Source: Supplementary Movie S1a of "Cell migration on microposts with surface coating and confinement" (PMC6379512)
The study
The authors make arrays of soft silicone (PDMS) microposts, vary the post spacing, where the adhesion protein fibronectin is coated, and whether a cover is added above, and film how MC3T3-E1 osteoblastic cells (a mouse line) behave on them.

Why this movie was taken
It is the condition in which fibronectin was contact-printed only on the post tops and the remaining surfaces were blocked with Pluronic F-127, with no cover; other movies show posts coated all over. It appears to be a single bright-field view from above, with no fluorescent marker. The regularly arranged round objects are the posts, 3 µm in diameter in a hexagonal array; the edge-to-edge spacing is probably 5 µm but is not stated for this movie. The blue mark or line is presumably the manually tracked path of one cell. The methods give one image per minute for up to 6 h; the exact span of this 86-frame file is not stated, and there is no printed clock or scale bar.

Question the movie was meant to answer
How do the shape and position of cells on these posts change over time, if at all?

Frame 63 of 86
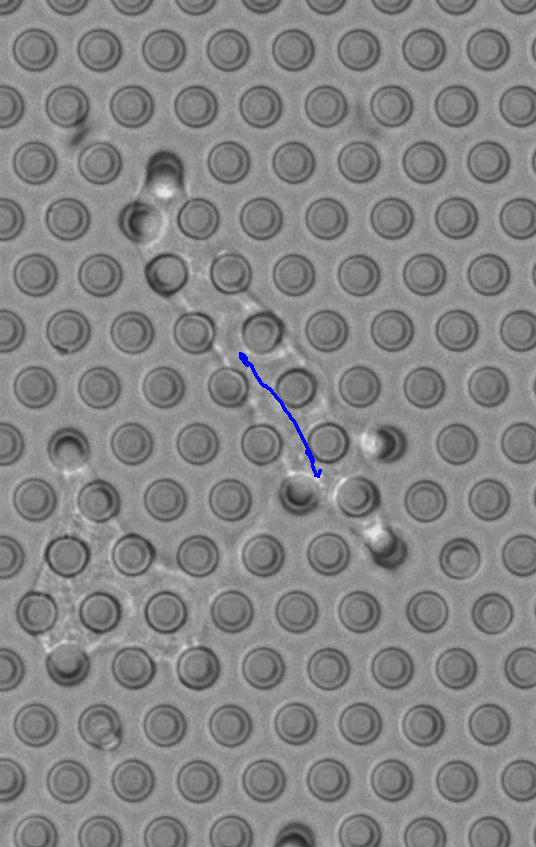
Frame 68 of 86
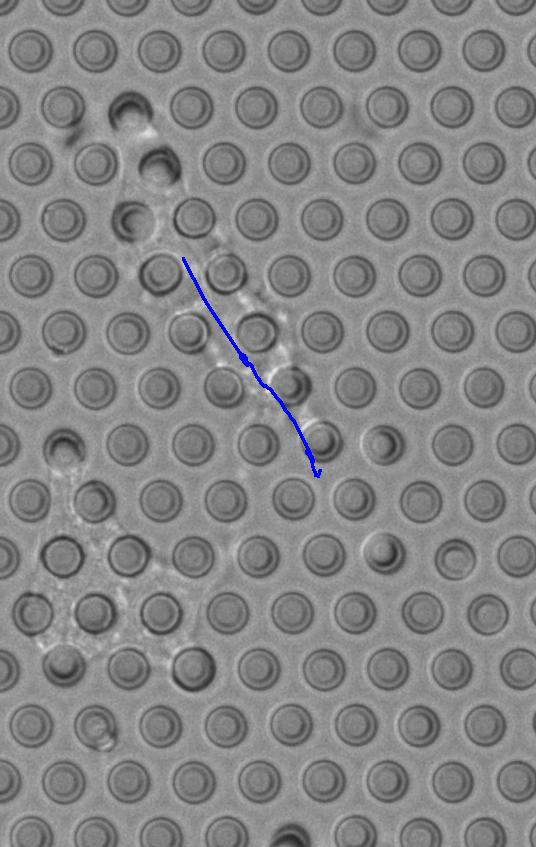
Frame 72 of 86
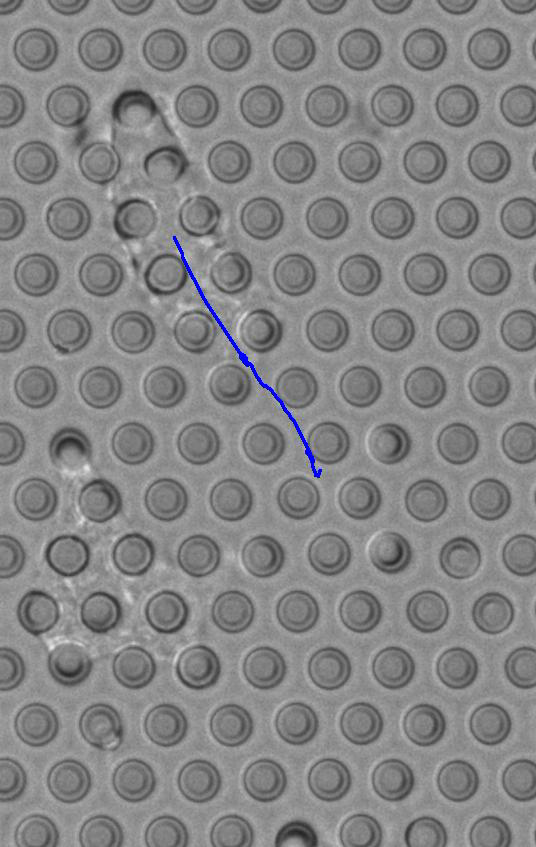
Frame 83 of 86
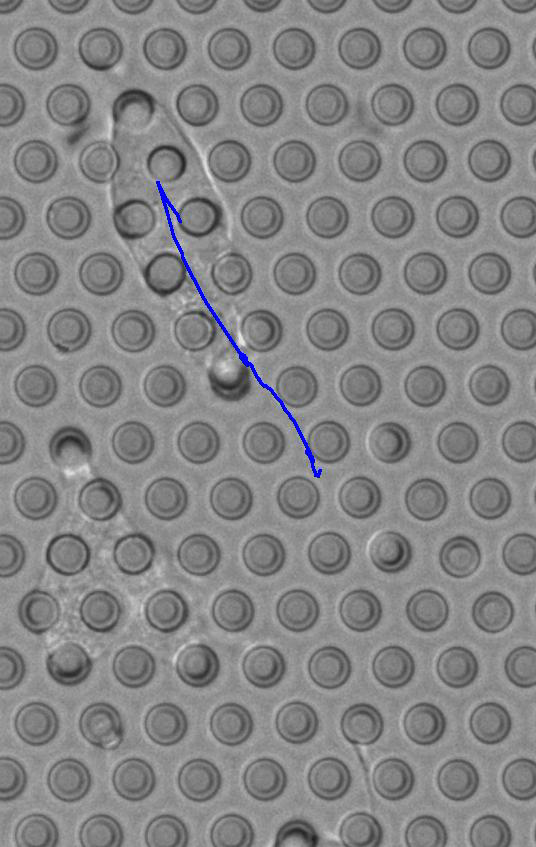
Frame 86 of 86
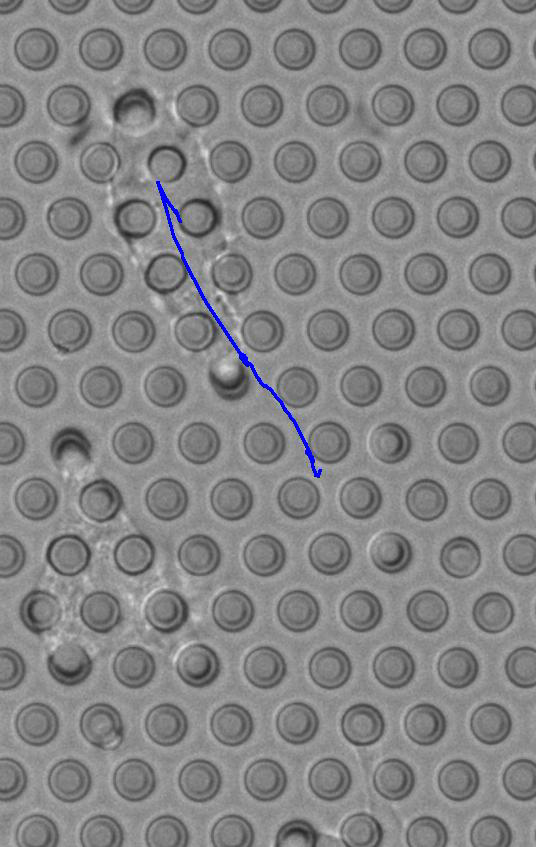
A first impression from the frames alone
Some abandoned posts stay offset long after the cell has left. Seen: after the tracked cell releases its two outer rear posts (64-66), both keep an offset inner ring and a one-sided dark crescent through frame 86, while nearby posts are symmetric. The crescents lie on the same side as during pulling, so the residual lean points toward the departed cell. A post vacated by the third cell also looks abnormal from about 54 to 86. By contrast, the rear post released near 37 looks almost normal by 39. Inference: long or strong loading may leave slow creep, partial base debonding or plastic set in the silicone, or left-behind membrane and adhesion remnants may alter the tops. Either would bias forces read from post lean and could leave a footprint for later cells. The notes treat recoil as essentially complete.

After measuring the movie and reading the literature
Silicone posts stay bent after cells leave
After crawling cells let go of soft silicone posts, strongly pulled posts did not spring fully straight but stayed slightly displaced roughly along the earlier pull and recovered slowly over tens of frames.

What is untested comes first. The cause of the lean was not tested: no cell-removal step, no stain, no separate image of top and base, no peak load, and only 17-48 frames after release. One movie and two migrating cells show it; none of the five other movies gives a clean repeat.

What is seen is firm. I followed 11 vacated posts against 47 never-visited ones, which wander about 0.06 px. Three were filmed before, during and after a visit. Two of these three stayed displaced from their own baseline: 1.8 and 2.45 px at release, 1.15 and 1.43 px at the end. Image registration agrees. The third, pulled only weakly, was back within 0.1 px. Of eight posts without a baseline, seven end farther off lattice than any control, two of them marginally, and one does not. The tracked cell's two outer rear posts are among the clear ones (3.1 and 3.6 px).

One part of the finding is wrong. The post released near frame 37 was 3.3 px off at frame 39, not almost normal, and recovered slowly like the rest.

The residual follows the earlier pull. In the eight posts measurable while still held, residual and held displacement are nearly parallel in seven and about 40 degrees apart in one. It does not always point to where the cell went, so I narrowed that claim. All ten displaced posts were still moving back at frames 70-86. One post was pulled down for long, then left briefly; the leftward part faded faster.

I infer delayed recovery of the silicone, at about 70%. Against a pure version of it, a decay to a non-zero constant fits better than a logarithm in five of eight posts, as lasting set would give. Set may contribute; the film is too short to tell. An intensity measure of load disagreed with residual direction and was dropped. Strands left by the cell are seen in fixed samples and are not excluded, mainly for the tracked cell's rear posts.

The paper's Methods, the Results passages read, Figs 3, 6, 7 and 9 and supplement pages 2-3 show bending under cells, tracks and speeds, but no post after release. The nearest opened paper uses a similar platform and the post's original position as its zero. PDMS is known to be viscoelastic. New here is only the post-by-post record; its use is a caution when reading force from recently vacated posts.

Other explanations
1. Plastic set or partial base debonding as the MAIN cause: about 15%; as a contributor about 40%. FOR: non-zero asymptotes (1.1-3.1 px) preferred by AIC in 5 of 8 posts. AGAINST: all 10 displaced posts are still moving back at frames 70-86, so the asymptotes are not reached.
2. Remnant membrane or retraction fibres still pulling, or altering the top optically, as the main cause: about 12%. FOR: SEMs of fixed cells show strands on post tops. AGAINST: no strand is visible; decay is smooth; C, D and E go on recovering after the third cell has left the field. Untested by staining; least excluded for A and B, whose cell is still nearby.
3. Fabrication offset: excluded for P and Q by baselines; for the 8 posts without a baseline up to about 1.6 px could be fabrication, so D, G and H end values alone prove nothing. It cannot explain their recovery.
4. Drift, focus, lighting or compression: about 2%. 47 controls stay put and posts lean in opposite directions in one frame.

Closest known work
PMC9061871 (opened by keyword) is nearest: same cell line, similar 3 um PDMS posts, top compared with its original position, traction falls when the trailing region is released. No residual offset or viscoelasticity in the passages found.
PMC9043277 (opened by keyword): Sylgard 184 and blends have storage and loss moduli; flat material, no posts or release.
PMC13335583 (abstract only): elastic analysis can misread forces on viscoelastic substrates; continuous substrates.
PMC6532909 (opened by keyword): PDMS pillars under spheroids; no matching viscoelastic passage.
That viscoelastic corrections for PDMS posts exist is recalled general knowledge; two further searches did not find such a paper in this library.
Left as new: a post-by-post recovery record after natural release by migrating cells, with pre-visit baselines for 3 posts.

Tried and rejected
Ring-template peaks and inner-minus-outer ring offset: both rings move together on several leaning posts, so this understates lean; replaced by outer-ring position. Intensity dipole as load proxy: disagreed with residual direction, dropped. Peak load: fits fail on strongly bent posts. Claim that the lean points to where the cell went: narrowed to 'along the earlier pull', because K and G do not point along the tracked cell's up-left departure. Claim of two classes, quick and retained: rejected for G; only weakly pulled R recovered at once. Claim that logarithmic decay fits equally well: rejected, it loses in 5 of 8. S1c line of posts: no visit filmed, no relaxation, not counted.

